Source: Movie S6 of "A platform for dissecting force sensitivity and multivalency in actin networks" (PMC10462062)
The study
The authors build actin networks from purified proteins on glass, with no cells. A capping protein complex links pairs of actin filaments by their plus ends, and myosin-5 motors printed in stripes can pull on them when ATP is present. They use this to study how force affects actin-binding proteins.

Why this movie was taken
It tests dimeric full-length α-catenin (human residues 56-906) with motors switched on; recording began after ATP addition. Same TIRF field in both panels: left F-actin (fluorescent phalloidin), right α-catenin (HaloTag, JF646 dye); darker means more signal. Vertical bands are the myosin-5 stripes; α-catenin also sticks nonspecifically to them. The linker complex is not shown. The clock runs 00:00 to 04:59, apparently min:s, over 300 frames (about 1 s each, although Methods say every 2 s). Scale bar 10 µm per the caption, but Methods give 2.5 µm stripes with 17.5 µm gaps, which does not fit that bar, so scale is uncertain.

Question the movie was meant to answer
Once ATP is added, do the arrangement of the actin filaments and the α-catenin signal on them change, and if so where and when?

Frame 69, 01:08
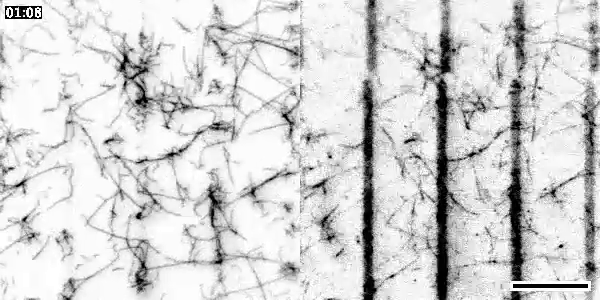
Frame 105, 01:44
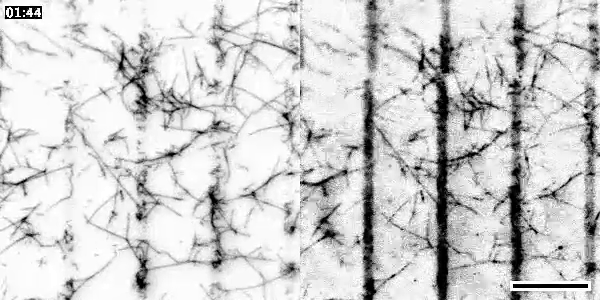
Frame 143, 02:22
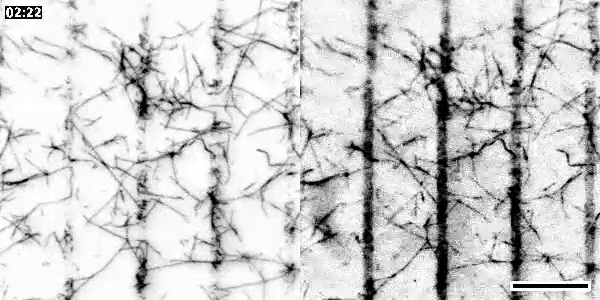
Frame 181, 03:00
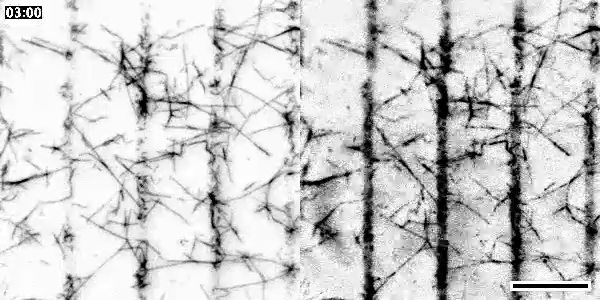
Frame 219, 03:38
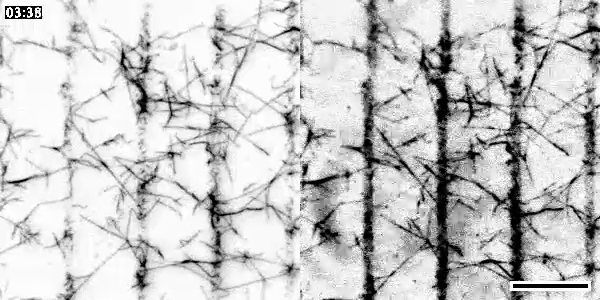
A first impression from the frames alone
Stripes act as loading stations that release decorated bundles within one short window. Seen: after more than a minute of actin collecting on the stripes, bundles emerge from the first stripe (about 01:57), third (about 02:03) and fourth (about 02:13), and a heavy bundle strengthens at the left edge by about 02:08. Each arrives with strong α-catenin, while the actin signal of some looks modest. Inference: filaments held on an α-catenin-rich stripe may be loaded and crosslinked until they are stiff enough for myosin-5 to push them out as units. Motors would then transfer α-catenin into the gaps by transport, a force-dependent but not tension-dependent route to more gap label. Later releases near 03:07-03:25 and 03:55 suggest the process repeats.

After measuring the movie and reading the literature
Motor stripes push out actin bundles; loading unproven
In one movie, two of four described actin bundles really do slide out of motor-coated stripes, but they carry at most modestly more α-catenin per actin than bundles already in the gaps, and nothing shows that the stripes loaded them.

The first reader proposed that motor stripes load actin bundles with α-catenin, stiffen them and release them within frames 118-143. The tests that would decide this, bleaching or blocking a stripe, cannot be run on this file, so the cause is untested.

Two of the four described events are real emergences. Free ends advance from stripe 3 at frame 124 and from stripe 4 at about 130. The stripe 4 bundle lengthens from 12 to 35 pixels, stalls, detaches and straightens. At stripe 1 a faint filament spans the gap at frame 118, just after a video refresh, and a knot then forms at the stripe edge. The left-edge bundle is present by frame 60 and gradually thickens. New actin touching stripes also appears at 154, 166-174 and 190-206, so there is no single window.

Loading predicts more α-catenin per actin on emerging bundles. I compared seven candidate sites with gap actin of equal brightness. Within whole boxes the mean excess is 7-12% (p 0.097 and 0.022). Restricted to newly occupied pixels it is 12-17%, all seven above one in both background methods (p 0.021 and 0.001). This went against my first reading that the bundles are ordinary. It is fragile: without stripe 1, which is not an extrusion, one method gives 8% (p 0.097), and the two clear extrusions alone give 12% (p 0.138) or 26% (p 0.008). The null regions are not newly arrived actin, and the video is compressed and contrast-scaled.

A modest enrichment would not show loading. Force-activated binding on bent, moving bundles, the paper's own mechanism, or display effects would give the same sign. Other predictions fail: stripes show no general loss of actin or α-catenin in the window, within limits of saturation, and the bundles leave bent rather than stiff. An apparent later gain on the stripe 4 bundle did not survive a fixed-mask check.

The simplest account is in the source paper: filaments at stripe edges are pulled on or pushed off by motors, in 5 µM α-catenin. A related preprint reports micron-scale buckling under barbed-end directed force. Figures 2-5, S5, S7 and S8 contain no comparison of emerged with resident bundles. Movies S5 and S7 cannot test it.

What is left as new is small: two timed extrusions and a possible 5-25% enrichment, from one field.

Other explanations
1. Stripe loading, stiffening and release (first reader), about 12%. For: modest enrichment at new pixels, 7 of 7 above 1; dark α-catenin at the S1 edge by frame 120-122. Against: significance is lost in one background method when S1, which is not an extrusion, is left out (1.08, p=0.097); S3+S4 p=0.138 in that method; no stripe-wide discharge; bundles are bent, not stiff; several groups, not one window.
2. α-Catenin binding raised by bending, compression or tension on moving bundles (the paper's force-activated binding), about 15%. For: the same enrichment; S4 box ratio about 1.5 after straightening. Against: no trend in C:A on a fixed mask of the stationary S4 piece (frames 143-153); ratio high already while slack.
3. Landing of floating bundles or codec refresh, about 5% for S3 and S4 (progressive advance argues against); quite possible for S1.
4. Display contrast, saturation (2-8% of α-catenin pixels) and one-frame channel offset or compression making new pixels look α-catenin-rich: may explain part of the 12-17%; not excluded, as only the processed video is available.

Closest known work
Nearest: PMC10462062 (source, opened): same movie; filaments pushed off stripes, α-catenin per actin rising after ATP. Left over: timing of two extrusions and a modest, background-dependent enrichment at newly occupied gap pixels.
PMC7588232 (opened, keyword passages): immobilised myosin V/VI gliding, forces enhance α-catenin binding; no stripes or extruded bundles.
PMC11343212 (opened, keyword passages): barbed-end directed force gives micron-scale buckling, matching a bent advancing end; no patterned stripes.
PMC13233326 and PMC3388086 (abstract openings only, not opened): apparent published version of the preceding preprint; active actin/fascin gels.
Search lists showed no paper on motor stripes loading and releasing crosslinker-bearing bundles.

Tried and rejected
My first reading that emerging bundles are simply ordinary in α-catenin: narrowed, because restricting to newly occupied pixels raised the mean to 1.12-1.17.
Rise of α-catenin on S4 after emergence (1.08 to about 1.5): not kept; a fixed mask shows no trend and tip profiles are noisy.
Left of stripe 1, early ratio 1.42: structure was there at 1.33-1.35 at frames 102-108.
Stripe-edge halo: gap ratio is flat with distance, 0.98-1.00.
Single synchronous release: later groups at 154-206.
Stripe discharge: none stripe-wide; exit sites gain both signals.
One earlier attempt at the newly occupied pixel test returned no output.

